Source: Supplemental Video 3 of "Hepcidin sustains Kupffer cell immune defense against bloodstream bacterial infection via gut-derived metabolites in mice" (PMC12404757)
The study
The authors inject bacteria into the bloodstream of mice and film the liver of living animals by intravital confocal microscopy. They compare wild-type (WT) mice with mice lacking hepcidin-1 (Hamp1–/–), the hormone that controls systemic iron, and ask whether hepcidin affects how Kupffer cells, the resident macrophages of the liver sinusoids, deal with circulating bacteria.

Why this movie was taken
The first experiments used a gram-negative bacterium, E. coli; this one uses a gram-positive species, Staphylococcus aureus, labelled with GFP and given intravenously. Two panels side by side: Hamp1–/– on the left, WT on the right. Blue, Kupffer cells; green, S. aureus (printed labels). The stain used for the Kupffer cells is not given in the text available. A printed clock runs from 00:00:00 to 00:17:24, apparently h:min:s, so about 17 min; its zero relative to injection is not stated. No scale bar is visible in the frames seen.

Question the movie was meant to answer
How do circulating S. aureus and Kupffer cells interact over time in the liver, and does this differ between Hamp1–/– and WT mice?

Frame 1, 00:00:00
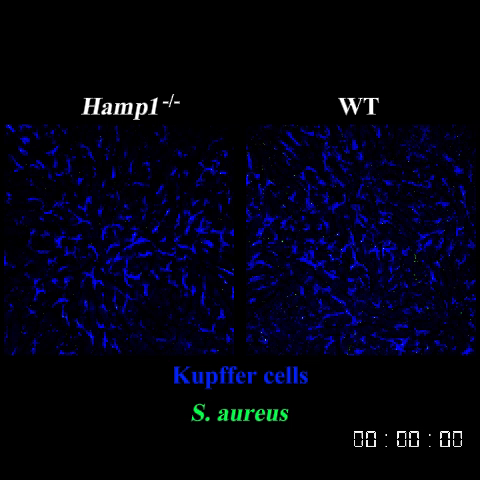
Kupffer cells sit anchored inside the liver sinusoids, filtering slow-moving blood that arrives mostly from the portal vein. In both mice their bodies and branching processes form short, curved segments that trace the sinusoid network. The unlabelled spaces between them hold hepatocyte plates and the rest of the vessel lumen. Other work shows that these macrophages arrest bacteria under flow, and that their receptor CRIg recognises lipoteichoic acid on gram-positive bacteria directly or binds them through complement C3 [PMC13722319].

Hepcidin normally makes cells degrade ferroportin, the iron exporter. Hamp1–/– mice have high serum iron but iron-poor tissue macrophages [PMC5410627], so the mutation could alter the catching cell, the bacterium's iron supply, or both. The movie tests whether capture itself changes.

At clock zero some capture has probably already happened. Roughly three-quarters of the GFP specks in each liver overlap Kupffer cells, far more than their share of the field would give by chance. The WT liver has about three to four times as many specks as the Hamp1–/– liver, including a small group lying mostly between Kupffer cells that may still be in the blood. The dimmest specks could be autofluorescence or noise. Because the interval since injection is unknown, this early difference may reflect timing rather than genotype. Kupffer cells are plentiful in both livers, but their label covers roughly a quarter to a third less of the Hamp1–/– field, so the mutant filter may be somewhat smaller, or only dimmer.

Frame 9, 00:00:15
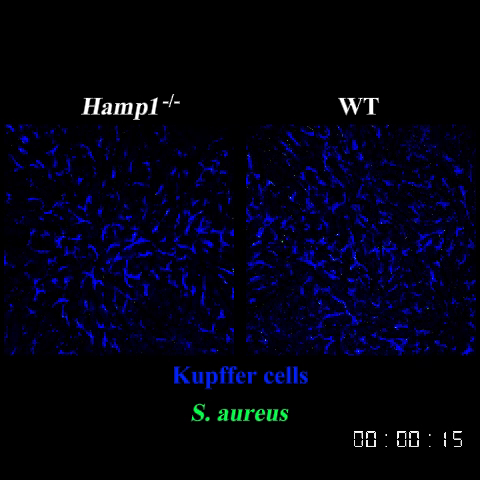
In the WT liver, S. aureus is lodging on Kupffer cells while other bacteria seem to pass through. The group of GFP specks between Kupffer cells is gone in the next image, by about 6 seconds, so those bacteria were probably carried on by the blood or only briefly tethered. By then, new specks lie along a branched Kupffer cell, and they remain in nearly the same place through 15 seconds. A few more dot an elongated Kupffer cell nearby. A new image comes only about every 9 seconds, long enough for a freely flowing bacterium to leave, so reappearance at the same site suggests binding, although a slight focus shift could also hide or reveal some specks.

The Kupffer cells stay in place, as expected of sentinels that let blood deliver their targets. CRIg may hold these bacteria, but the movie does not show the receptor or whether engulfment has begun.

The Hamp1–/– liver shows about a quarter as many specks, most of them faint and most at Kupffer cells, with no clear increase yet. With so few bacteria visible there, fewer arrivals cannot be separated from weaker capture.

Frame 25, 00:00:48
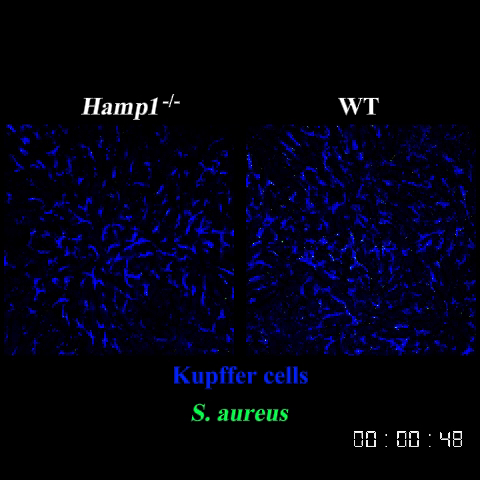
The WT Kupffer cells are now accumulating S. aureus, because bacteria that bind tend to stay while the blood keeps delivering more. The branched Kupffer cell that held a few GFP specks at 15 seconds keeps several of them in place and gains others by about 30 seconds, and neighbouring cells also become dotted. A small group between Kupffer cells near 42 seconds is gone by 48, so some bacteria still seem to pass without firm binding. Capture is uneven: a few cells carry several bacteria while many carry none, probably because flow brings more bacteria down some sinusoids, though receptor levels could also differ.

One bright speck stays put in a gap between Kupffer cells throughout. It may be stuck to endothelium or held by a Kupffer process outside the focal plane.

The Hamp1–/– liver gains only a few specks, at least one on a Kupffer cell. The gap between livers is widening, but delivery or injection timing could still explain it.

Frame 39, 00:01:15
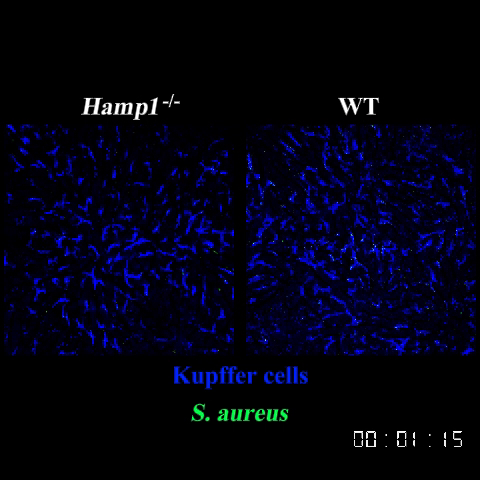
The WT Kupffer cells keep holding the S. aureus they have caught and add more, slowly. Most GFP specks on the branched cell stay in place throughout this interval, and its neighbours become more densely dotted. Holding for this long favours firm adhesion over brief tethering, although the bacteria could be on the surface or already engulfed. Bacteria are still circulating: a short trail of specks away from the main cluster is gone by 57 seconds, and a speck between cells appears near 66 seconds and is gone by 75. The isolated speck noted earlier still stays in its gap.

In the Hamp1–/– liver, bacteria now clearly arrive, and the brightest newcomers do not lodge. A bright one drawn out as if moving during the scan appears from 57 to about 65 seconds and is gone in the following image; by 75 seconds others have appeared, mostly beside Kupffer cells, at least one also drawn out. Meanwhile about two dozen faint specks, most of them at Kupffer cells, keep their places, a few more than at 48 seconds against well over a hundred such sites in WT. The mutant cells therefore hold some bacteria. This weakens the idea that no bacteria reach this field, but lower delivery still cannot be separated from poorer capture.

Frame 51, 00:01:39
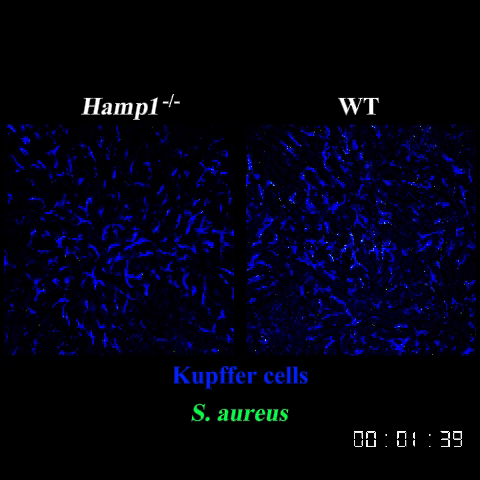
The WT Kupffer cells hold most of their S. aureus, and GFP specks now dot more cells away from the branched cell and its neighbours, including elongated ones. Cells that had looked nearly empty can apparently bind bacteria, so the earlier unevenness may have come partly from which sinusoids were supplied first, although differences in receptor level remain possible. The spread is smaller than it looks: around 87 to 97 seconds about as many WT sites fade as appear, across the field, while the Kupffer cell label itself brightens. A slight change of focal plane probably reveals some bacteria and hides others. The brightest isolated speck, in its gap since clock zero, vanishes at this step, so it may have detached or simply left the plane. The Kupffer cells themselves do not visibly move or change shape, and uptake still cannot be told from surface binding.

In the Hamp1–/– liver, the bacteria seen beside Kupffer cells at 75 seconds, including the drawn-out one, are mostly gone, as expected if they were passing or only briefly tethered. The couple of dozen fainter specks at Kupffer cells nearly all remain, with no net addition. That looks less like poor holding than few new captures, though so few arrivals mean lower delivery could contribute.

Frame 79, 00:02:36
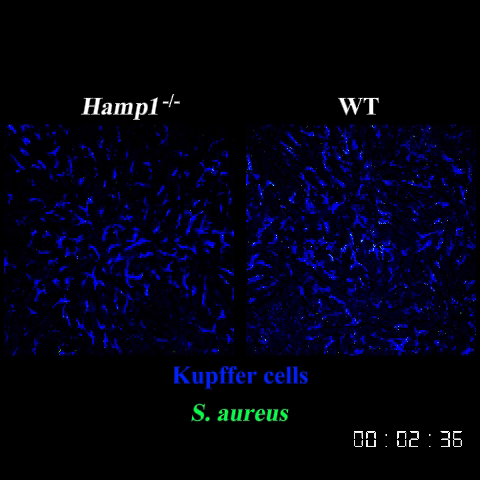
The WT Kupffer cells keep their catch and add to it at a slower pace: the branched cell and its neighbours keep their S. aureus for another minute, and GFP specks stay lined up along several cells elsewhere, including elongated ones near the edges of the field. The number of steady sites rises by about a fifth. Capture may be slowing as the blood is cleared or as the best-supplied cells fill their binding sites, but some specks between cells still come and go, so bacteria probably remain in circulation.

The Hamp1–/– Kupffer cells are adding to their small number of held bacteria. One branched cell carries a bright speck by about 2:18 that is still there at 2:36, and faint, steady specks at Kupffer cells increase from a little over twenty to about thirty-five. These mutant cells can therefore bind S. aureus, which argues against a complete loss of capture. They carry about a quarter as many steady sites as WT, consistent with less efficient capture, although later or lower delivery could produce the same pattern. Engulfment still cannot be resolved in either liver.

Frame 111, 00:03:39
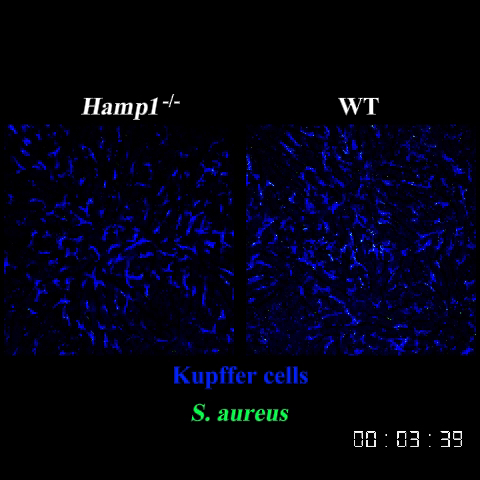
The WT Kupffer cells are holding their catch rather than expanding it quickly. The branched cell and its speckled neighbours keep S. aureus at nearly the same sites for another minute, as do several elongated cells further away, with only modest additions. Retention against continuing flow strengthens the case for firm binding. The GFP of the held bacteria shows no general fading, so there is no sign yet of widespread digestion or acid quenching. That does not exclude engulfment, since phagosomes probably need longer to acidify and degrade their contents. Faint specks between cells still come and go, so some bacteria may remain in circulation, though the dimmest are close to noise.

The Hamp1–/– Kupffer cells also hold rather than add. Nearly all of the roughly thirty-five steady specks seen at 2:36 can still be found at 3:39, some dimmer, with only a few new ones. Bacteria that do bind therefore mostly stay, as in WT. The low mutant catch at this stage comes more from few bindings than from release, but whether fewer bacteria arrive or fewer stick on contact cannot be told.

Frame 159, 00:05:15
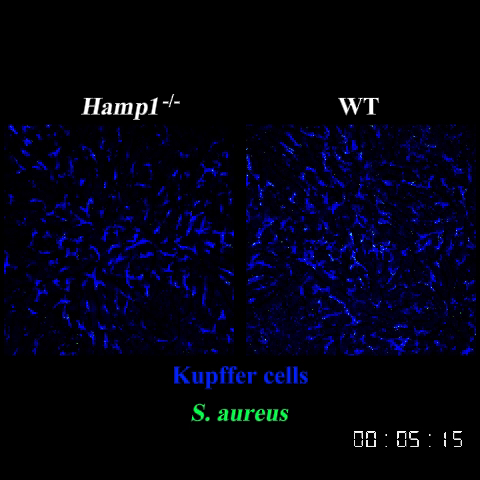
The WT Kupffer cells go on adding S. aureus slowly while holding what they already have. The branched cell keeps its row of GFP specks throughout. Several elongated cells away from it, including one whose length is now dotted and others near the field edge, carry somewhat more by 5:15. Growth at these outlying cells suggests bacteria are still reaching open binding sites, so capture has not simply ended. Beside the branched cell, the neighbouring cluster brightens around 4:27 to 4:43 and looks sparser by 5:15. Some of those bacteria may have detached or been moved inside the cell, but a slight focus change could do the same. Bright GFP persists elsewhere, so there is still no sign of widespread digestion.

The Hamp1–/– Kupffer cells are also accumulating bacteria, slowly and from a low base. Steady specks increase from about thirty to about forty-three, with new ones both near the field edge and centrally, nearly all at Kupffer cells, and about eleven cells now carry more than one. In proportion this rise is larger than in WT, so the mutant cells are still loading after WT loading has slowed. Their catch remains about a quarter of the WT number, which fits weaker or slower capture, though lower delivery remains possible.

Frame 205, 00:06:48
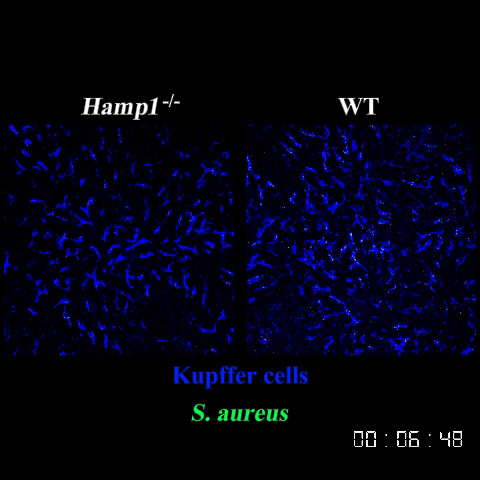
The WT Kupffer cells have reached something close to a plateau: they hold the S. aureus they caught but add few more. GFP specks keep nearly the same sites along the branched cell and the elongated cells around it for another minute and a half, with only a slight net gain. Capture may be slowing because most circulating bacteria have been cleared or because well-supplied cells have filled their accessible binding sites. The held bacteria stay bright, so killing or acid quenching is still not evident, and surface binding cannot be told from uptake. The cluster beside the branched cell brightens and dims by a tenth or so between images without a lasting decline, so its dip at 5:15 was probably reversible, from small focus shifts or brief tethering, rather than loss.

The Hamp1–/– Kupffer cells continue to gain a little. Steady specks rise from about forty-three to fifty, and some sites brighten. Most earlier specks remain, although several fade, including a few beside cells. Holding with slow addition fits binding that works but succeeds rarely. Lower delivery is not excluded.

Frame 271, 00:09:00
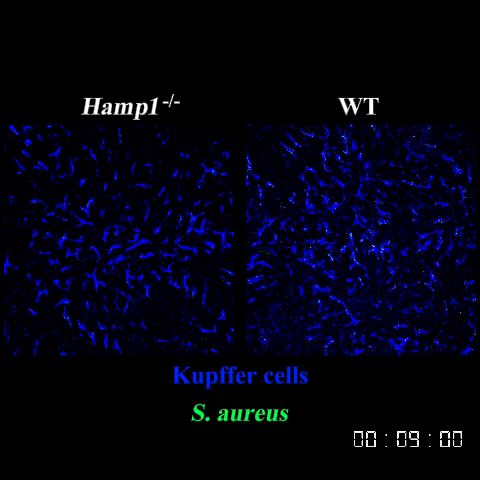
The WT Kupffer cells stay on their plateau, holding S. aureus with no net gain across the field. The branched cell keeps its row of GFP specks, and the cluster beside it grows brighter from about 7:00 to 8:20, so a few bacteria may still be caught or gathered locally. Other sites, including some near the field edge, dim over the same period, and new sites are few. Some bacteria may still be circulating, but arrivals that stick now only offset apparent losses, part of which could be small focus shifts. Most held bacteria remain bright, giving no sign of widespread killing or acid quenching.

The Hamp1–/– Kupffer cells now approach a plateau of their own, at about fifty steady specks, roughly a third of the WT number. Nearly all those present at 6:48 are still there, and about ten new ones appear, mostly at Kupffer cells; from about 7:54 a few neighbouring cells toward one side carry specks that persist to 9:00, and a cell on the opposite side keeps its speck throughout. The mutant cells thus hold bacteria about as steadily as WT once bound. Fewer successful captures seem a better explanation than poor holding, but lower delivery could also keep the numbers low.

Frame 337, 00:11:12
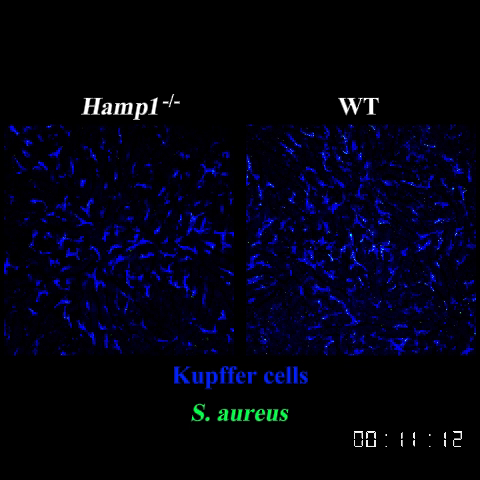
The WT Kupffer cells are mainly holding S. aureus now, with little net capture over two minutes. The branched cell, the cluster beside it and the dotted elongated cells keep GFP specks at nearly the same sites. One site near the end of the branched cell grows brighter and more compact by about 10:06 and stays so through 11:12. Another bacterium may have bound there, or neighbouring ones may have been gathered together, possibly during engulfment, but single bacteria are not resolved well enough to tell. Held bacteria elsewhere show no general fading, so widespread killing or quenching is still not evident.

In the Hamp1–/– liver, a few specks appear together near one edge at 10:06 and are gone by 10:27. If these are bacteria, some are still arriving without being held, which makes the scarcity harder to blame on absent delivery alone. The mutant Kupffer cells have stopped gaining: most of their specks stay put, with about forty steady sites left of fifty. Several brighten while others fade, so some bacteria may be added to occupied sites or gathered within cells while others detach, are quenched or leave the focal plane.

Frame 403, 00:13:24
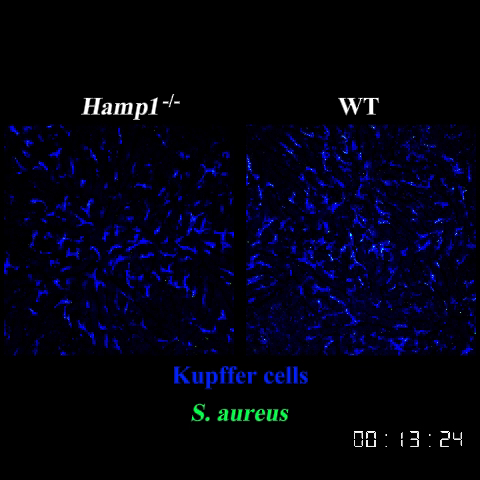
The WT Kupffer cells are now in a holding phase: over two more minutes they keep nearly all their S. aureus, with few new sites and at most a slight decline. GFP specks stay at the same sites along the branched cell, in the cluster beside it and on the dotted elongated cells. The compact bright site near the end of the branched cell also persists, so its earlier brightening was a lasting change rather than flicker. Capture has probably slowed because few bacteria remain in the blood, though filled binding sites could also limit it. Lasting GFP does not show that the bacteria remain outside the cells; in other work, some S. aureus survive and replicate inside Kupffer cell phagolysosomes [PMC9405036].

The Hamp1–/– liver still receives bacteria. At about 11:25 a long, bright streak crosses beside a Kupffer cell and is gone in the next image, as expected of a bacterium swept along during the scan. The mutant Kupffer cells keep about forty specks, nearly all the same ones as at 11:12, and add very few. With both livers now level, a simple delay of a few minutes in the mutant becomes unlikely, but a lower delivered dose is not excluded.

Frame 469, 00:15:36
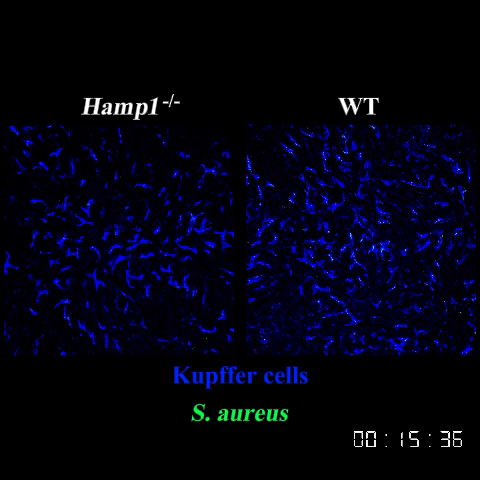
The WT Kupffer cells remain in the holding phase, keeping nearly all their S. aureus sites over another two minutes with few new ones. GFP specks keep their places along the branched cell, in the cluster beside it and on the elongated cells. The compact site and the cluster fluctuate by a tenth or so from image to image without a lasting drop, which looks more like small focus or imaging changes than bacterial loss or digestion. Such stable positions mean the bacteria are firmly bound or already inside cells that are themselves staying put; GFP alone cannot tell which.

The Hamp1–/– Kupffer cells likewise hold what they have: almost every steady speck of 13:24 is still present, with few additions. Some of the brightest dim, while the Kupffer cell label also weakens slightly, so a focus change or bleaching is as likely as quenching or loss. A speck near the lower edge of the field lies in a gap between cells at both ends of the interval, so it is probably stuck to something other than a visible Kupffer cell. The Kupffer cell network persists in its sparser form, so a loss of cells during the movie does not explain the low catch. Impaired binding would fit, but lower delivery remains possible.

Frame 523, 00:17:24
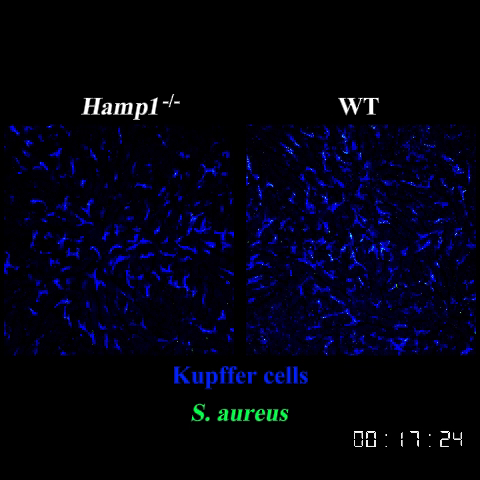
The WT Kupffer cells end the movie still holding their S. aureus, with little net change. GFP specks keep their places along the branched cell and its neighbours, and the compact site near that cell's end is still bright at 17:24, with no sign of digestion there. A small group of specks appears among the WT cells only in the last image. Bacteria are probably still circulating at low numbers, but whether these would have been held cannot be known.

The Hamp1–/– Kupffer cells also keep their steady specks, about forty-five against roughly 165 in WT. Near the lower edge, two specks lie in gaps between cells: one has been there throughout this interval and the other has strengthened. If these are bacteria, something other than visible Kupffer cells can hold them.

Over 17 minutes, WT cells load fast and retain many bacteria, while mutant cells load slowly and level off at about a quarter to a third of the WT number, yet retain most of what they bind. The sparser Kupffer cell coverage in the mutant field accounts for only part of that gap. This fits fewer successful captures without hepcidin, but one field per genotype cannot exclude lower delivery, and the movie shows neither the receptor nor iron status behind it.

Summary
Kupffer cells act as a fixed filter: anchored in the sinusoids, they bind bacteria that the blood carries to them, in other work partly through CRIg, which recognises lipoteichoic acid or complement on the bacterium [PMC13722319]. At clock zero both livers already have GFP specks at Kupffer cells, three to four times more in WT. WT cells load fast: steady sites more than double between 0:15 and 0:48 and reach about 150 by 2:36. Part of the apparent spread near 1:30 is probably a slight focus change. Loading slows after that, levels off near 170 to 180 by about 6:48 and mostly holds to 17:24. Fewer bacteria may remain in the blood, or binding sites may have filled. The held bacteria show no general loss of GFP. The Hamp1–/– cells also accumulate bacteria, but slowly: from about twenty steady sites at 0:48 to about fifty at 6:48 to 9:00, then about forty to forty-five to the end. Most bacteria that bind stay, in both genotypes. Surface binding cannot be told from engulfment in either liver.

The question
The movie answers partly. WT Kupffer cells catch S. aureus within seconds to minutes and retain them, as 0:15, 1:15, 2:36 and 6:48 show in sequence. Hamp1–/– Kupffer cells do the same less often: they level off too, so the gap is not a simple delay, and they end with about a quarter of the WT sites. Their label covers roughly a quarter to a third less of the field, too small a difference to account for the whole gap. Bright drawn-out or brief bacteria at 0:57, 1:15, 10:06 and 11:25 show that some arrive without being held. In a related movie of this study with E. coli, many bacteria reach the Hamp1–/– liver but most lie away from Kupffer cells, which supports a capture defect. Fewer successful captures without hepcidin, rather than poor holding, is therefore the best reading. One field per genotype, an unknown interval since injection and unmeasured S. aureus delivery prevent a firm conclusion. Killing and the molecular cause are not addressed.

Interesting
1. WT loading is uneven: the branched cell and its neighbours fill early, while about half of the labelled Kupffer cell profiles never carry a steady speck. Blood supply or receptor level could explain this. The pattern is clear, its cause is not. Labelling plasma flow, CRIg and portal landmarks in the same field would separate them.

2. Bacteria stay strung along elongated WT cells (5:15–17:24) instead of visibly gathering at one place. They may remain at the surface or in separate phagosomes. In another movie of this study, E. coli particles that glow when acidified light up in Kupffer cells of both genotypes over roughly 5 to 15 minutes, so bacteria caught early here could already be inside acid compartments. I am fairly sure of the pattern but unsure of the state. An antibody reaching only external bacteria, plus a pH-sensitive dye on S. aureus, would test it.

3. Some Hamp1–/– specks stay in gaps between Kupffer cells; one near the lower edge lasts from about 6:30 to the end. Anything that steady is not in flow, so it could be held by endothelium, neutrophils, platelets or a Kupffer process out of plane. The persistence is clear, but whether these are bacteria is less certain. Labelling those cells, imaging faster and counting bacteria in blood and other organs would show where uncaught bacteria go.

